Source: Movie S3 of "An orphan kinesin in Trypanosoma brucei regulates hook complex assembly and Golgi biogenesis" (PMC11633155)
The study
The authors examine where KIN-G is located in insect-form (procyclic) trypanosomes and what it does there, and test the purified protein on microtubules in vitro.

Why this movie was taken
It is one of a set of cell-free microtubule gliding assays comparing wild-type KIN-G with ATP, wild-type KIN-G with AMP-PNP (an ATP analogue that cannot be hydrolysed), and a G266A mutant with ATP. This file is wild-type KIN-G with AMP-PNP. His-tagged KIN-G made in bacteria is attached to the cover glass of a flow chamber, then Taxol-stabilised microtubules assembled from porcine brain tubulin are added. The microtubules are rhodamine-labelled, shown here in greyscale as bright filaments; KIN-G itself is not labelled. These microtubules do not have the differently coloured minus ends used in another movie. Single panel, confocal microscope; the methods give one image every 5 s. There is no printed clock or scale bar in the frames shown.

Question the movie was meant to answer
How do microtubules on a KIN-G-coated surface behave over time when AMP-PNP is supplied as the nucleotide?

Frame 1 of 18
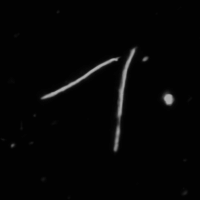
The system here is a stripped-down motor assay: KIN-G molecules, unlabelled and so unseen, are fixed to the glass, and rhodamine-labelled, Taxol-stabilised microtubules lie over them. Taxol suppresses growth and shrinkage, so a filament whose two ends advance together along its axis would point to motor work rather than tubulin turnover. In transport kinesins, meeting a microtubule drives ADP out and leaves an empty, strongly bound head; ATP binding then makes the force-producing change of shape, and hydrolysis and phosphate release let the head detach and start again [PMC4358365]. Because the motors are anchored, repeated cycles push the microtubule along. AMP-PNP fills the nucleotide pocket and mimics the ATP state but cannot be hydrolysed, so it should hold heads in a strongly bound state. The experiment therefore asks whether KIN-G needs hydrolysis to move microtubules, or whether binding alone is enough.

At this moment two long microtubules, or thin bundles, have settled on the surface. Both are sharp along nearly their whole length, which fits attachment close to the glass, probably through KIN-G, though nonspecific sticking would look the same. Their gentle bends may have been locked in as they landed. The steeper filament has a thin, dim stretch with roughly 40% of the neighbouring fluorescence. A true break this long would look almost empty, so some lattice probably runs through it, as where a bundle loses a microtubule. The other filament's tip looks slightly forked, but at a scale too fine to interpret from one image. The compact bright body is probably aggregated tubulin. One frame cannot show whether anything glides, but the ends and the dim stretch give landmarks for detecting it.

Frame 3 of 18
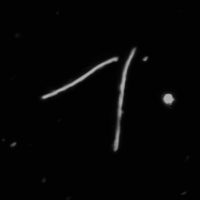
Neither microtubule has glided in the roughly 10 s since the first frame: both ends of each filament and their bends stay in place, apart from small tip changes no larger than the frame-to-frame flicker. This is what KIN-G heads held on the lattice by AMP-PNP would produce, since binding without hydrolysis gives no repeated stroke and release. Nonspecific sticking would look the same, and with so short an interval and no scale bar, very slow gliding remains possible.

The dim stretch in the steeper filament looks shallower than at the start, but it still has only about half the fluorescence of the lattice above it and lies at the same place, so it remains a usable mark on the filament. The other filament's forked tip now looks blunt, so the fork was probably image noise rather than splayed microtubules. Several faint specks change brightness and outline without leaving their sites, so they are probably small tubulin fragments stuck to the surface rather than drifting in solution.

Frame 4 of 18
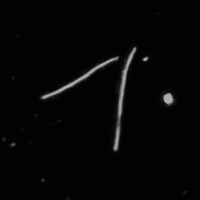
Both microtubules remain held in place 5 s later, with no net shift of their ends or bends along their axes. The steeper filament's dim stretch sits where it was in the last frame and carries a little over half the fluorescence of the lattice above it, so it is probably a real thinner or less labelled segment, and its fixed position argues against sliding of the lattice.

Neither filament swings sideways, which suggests several attachments along its length. KIN-G heads locked on by AMP-PNP would do this, though nonspecific adhesion still could too. The brighter short tubulin pieces near the filaments also stay put. In gliding by other kinesins, short microtubules travel about as fast as long ones, so if these pieces are microtubules, their stillness agrees with the absence of motor cycling.

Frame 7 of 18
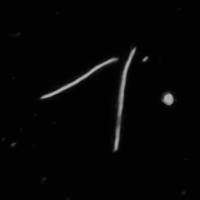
KIN-G still holds, but does not transport, the microtubules: over another 15 s, about 30 s in all, neither filament makes a net advance along its axis. The slight shifts at some ends are not matched by the opposite ends, as gliding of a whole filament would require. The steeper filament's dim stretch persists at essentially the same position, strengthening its use as a mark on the lattice, and the short tubulin piece beside that filament's upper end also stays put.

The tip of the other filament nearest its neighbour hooks briefly and then straightens, with no progressive direction. A loose end beyond the last attachment could do this, but microtubules are stiff over such short lengths, so frayed protofilaments, a small attached fragment or image noise are at least as likely.

The stillness is not how wild-type KIN-G behaves with fuel. In the companion movie with ATP, microtubules advance by roughly a sixth to a quarter of their own length between successive images. That contrast fits AMP-PNP-locked heads without repeated strokes, although the two filaments here could still be held partly by nonspecific adhesion.

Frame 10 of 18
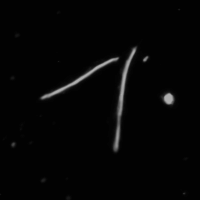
KIN-G still leaves the microtubules in place: after another 15 s, about 45 s in all, both filaments keep the same end positions and bends, with no consistent axial advance. The loaded, unhydrolysed nucleotide has evidently not supported transport on this timescale, as expected if AMP-PNP stalls the heads before release.

The steeper filament's thin stretch again begins at a fairly abrupt step, which would fit a place where fewer microtubules overlap in a bundle. If so, neighbouring microtubules of opposite polarity driven by cycling motors would slide apart or together, yet this stretch neither lengthens nor shortens progressively, so there is no sign of sliding within the bundle either.

The other filament's tip hooks and straightens again, but the short tubulin piece and the compact aggregate change outline at the same moment and then recover. That makes image noise likelier than the frayed or loose end I suggested earlier. Nonspecific adhesion remains an alternative.

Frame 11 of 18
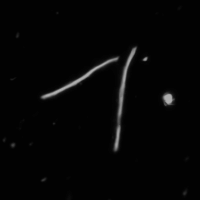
KIN-G still holds the microtubules without transporting them: in this 5 s step, about 50 s into the movie, both filaments keep their end positions and overall course. The mid-length bends of the shallower filament look slightly different, but its two ends do not advance together, so the change does not amount to gliding.

The steeper filament's thin stretch now looks slightly shorter, with its sharper edge on the lower side instead of the upper. If a microtubule within a bundle had slid to close this gap, the filament's lower end should probably have shifted too, and it has not. The change is also no larger than the scatter of the stretch's edges so far, and its fluorescence stays at about half that of the lattice above. A local change in the number of overlapping microtubules therefore remains possible, with no sign that they slide past one another. The short tubulin piece looks more compact but remains in place, and the aggregate's outline also flickers, so depolymerisation need not be invoked. Stalled, AMP-PNP-bound heads remain the likely explanation, with nonspecific adhesion still possible.

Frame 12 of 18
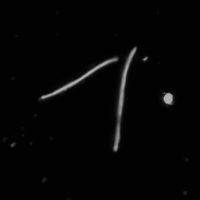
KIN-G still holds both microtubules without transporting them, about 55 s into the movie. The steeper filament keeps both ends and its curve, and its thin stretch has softened from the sharp lower edge of 5 s ago into a gradual dimming. That reversal makes the apparent shortening in the last frame flicker rather than sliding within a bundle.

The shallower filament deserves a closer check. A faint wisp now extends past its far end while the tip nearest its neighbour looks slightly blunter, so for once both ends hint at the same direction. However, the bright body still ends at almost the same place, and the shift is no larger than earlier tip fluctuations. Gliding would have to carry it further in later frames. Its mid-length bends have also smoothed, so their change in the last frame was probably noise. AMP-PNP-stalled heads still fit best, with nonspecific adhesion not excluded.

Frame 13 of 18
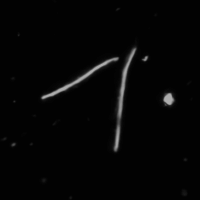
KIN-G has still not moved either microtubule after about 60 s, and the one hint of gliding has failed its test. The faint wisp beyond the shallower filament's far end is gone, the bright body ends where it did before, and the tip nearest its neighbour is sharp again without having drawn back. A gliding microtubule would have carried both ends further the same way, so the wisp was probably a passing tubulin fragment or noise.

The steeper filament bends a little more sharply in its upper part, but its ends and thin stretch stay put. In gliding assays, motors pushing against a stuck point make a filament buckle progressively. This slight bend is within the earlier flicker and would have to grow to suggest such a force.

A full minute without net advance fits KIN-G heads that bind AMP-PNP but cannot complete their cycle. Nonspecific adhesion could still contribute to the hold.

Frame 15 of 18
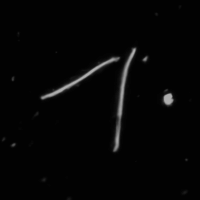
KIN-G still holds the microtubules without driving them, about 70 s into the movie, and there is no sign of motor force building up. The bend in the steeper filament's upper part is about as sharp as it was 10 s ago, whereas motors pushing against a stuck point should have deepened it into a buckle. Its small variations are therefore probably flicker in the apparent outline, around a gentle curve the filament has kept since the start.

The same filament's lower tip now turns slightly sideways, but its upper end has not advanced to match. At the shallower filament, the tip nearest its neighbour looks a little longer and thinner while the far end stays essentially in place, so the lattice has not been carried along. The thin stretch again has a sharp upper edge, as in some earlier frames, with no steady drift. AMP-PNP-stalled heads remain the favoured explanation, although this movie alone cannot separate them from nonspecific adhesion.

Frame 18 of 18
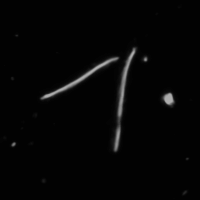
KIN-G has held both microtubules without transporting them to the end of the movie, about 85 s in all. The steeper filament's ends and curve are where they were, and its sideways lower tip has straightened, so that was a fluctuation. The shallower filament's tips have changed slightly in shape, but the filament has not advanced along its axis: any steady advance of either over the whole movie is below about 1% of its length.

The steeper filament's thin stretch is again a dim, narrow waist between two brighter segments. It is no shorter than before and still carries about 40% of the neighbouring fluorescence, so some lattice probably continues through it and a new break need not be invoked. The segments on either side have not separated or run into each other, giving no sign that motors are pulling on them independently.

The movie therefore shows retention without gliding when AMP-PNP is supplied. In the companion movie with ATP, wild-type KIN-G carries microtubules right across the field, so the purified motor can be active, and the contrast supports KIN-G needing hydrolysis to complete its cycle. Nonspecific adhesion of these two filaments, or inactive motor in this chamber, is less likely but not excluded, and gliding far slower than with ATP could still escape detection.

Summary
In this assay, surface-anchored KIN-G can keep a microtubule moving only if its heads repeatedly bind, stroke and release. AMP-PNP fills the nucleotide pocket but cannot be hydrolysed, and should hold heads strongly bound on the lattice. Taxol suppresses tubulin turnover, so a filament whose two ends advance together would indicate motor work.

Two long rhodamine-labelled microtubules, or thin bundles, were already on the surface at 0 s. They kept their end positions and overall courses at 15, 50, 60 and 85 s; any steady advance was below about 1% of their length. Small changes at tips and bends reversed or failed to progress. A possible advance of the shallower filament at 55 s had gone by 60 s, and the steeper one's upper bend varied slightly without deepening into a buckle. The steeper filament's thin stretch flickered in outline but kept its place and length.

The microtubules were therefore retained without transport or visible shortening. KIN-G heads stalled by AMP-PNP probably held them, although KIN-G is unseen and nonspecific adhesion could contribute.

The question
Microtubules on KIN-G with AMP-PNP stay bound and do not detectably glide for about 85 s. The movie answers this descriptive question clearly for the two filaments in view: frames 1, 4, 11, 13 and 18 show both ends of each in essentially the same places, and frames 12 and 13 dispose of the one hint of movement.

The companion movies sharpen the reason. With ATP, microtubules on wild-type KIN-G advance roughly a sixth to a quarter of their length per image, at least a hundred times faster than any drift here if interval and magnification match. With ATP but the G266A mutant, two microtubules stay as still as these. Both fit a need for hydrolysis. What remains open is what holds these particular filaments: in later assays from this group, KIN-G phosphorylated by a trypanosome kinase bound far fewer microtubules, so attachment depends largely on KIN-G, yet still, nonspecifically attached microtubules also occurred and were left out of counts [PMC13544905]. A motor-free surface with AMP-PNP would separate these.

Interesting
First, the steeper filament has a persistent thin stretch, about a tenth of its length, with about half the neighbouring fluorescence. A complete break would look emptier, so some lattice probably runs through it. It could be a bundle step, damaged lattice, or a weakly labelled seed with brighter lattice grown from both ends; this group's later protocol starts from seeds containing about one-fifth labelled tubulin [PMC13544905], but the other filament shows no such stretch. I am fairly sure it is real, but not of its nature. Electron microscopy or differently coloured seeds could identify it.

Second, both microtubules keep gentle bends and show neither sideways swinging nor drift along their axes. This suggests several firm attachments, rather than the weak tethering that lets microtubules diffuse along some motor surfaces. Confidence is moderate, and the attachment could be nonspecific. Lower KIN-G densities, ADP, and exchanging AMP-PNP for ATP would test whether the hold is specific and reversible.

Third, many faint specks vary in shape and brightness but recur at the same sites, several in every frame. They are probably surface-bound tubulin fragments near the detection limit. Confidence is moderate that they are fixed, low as to what they are. Total internal reflection imaging, washes and KIN-G-free glass would test this.

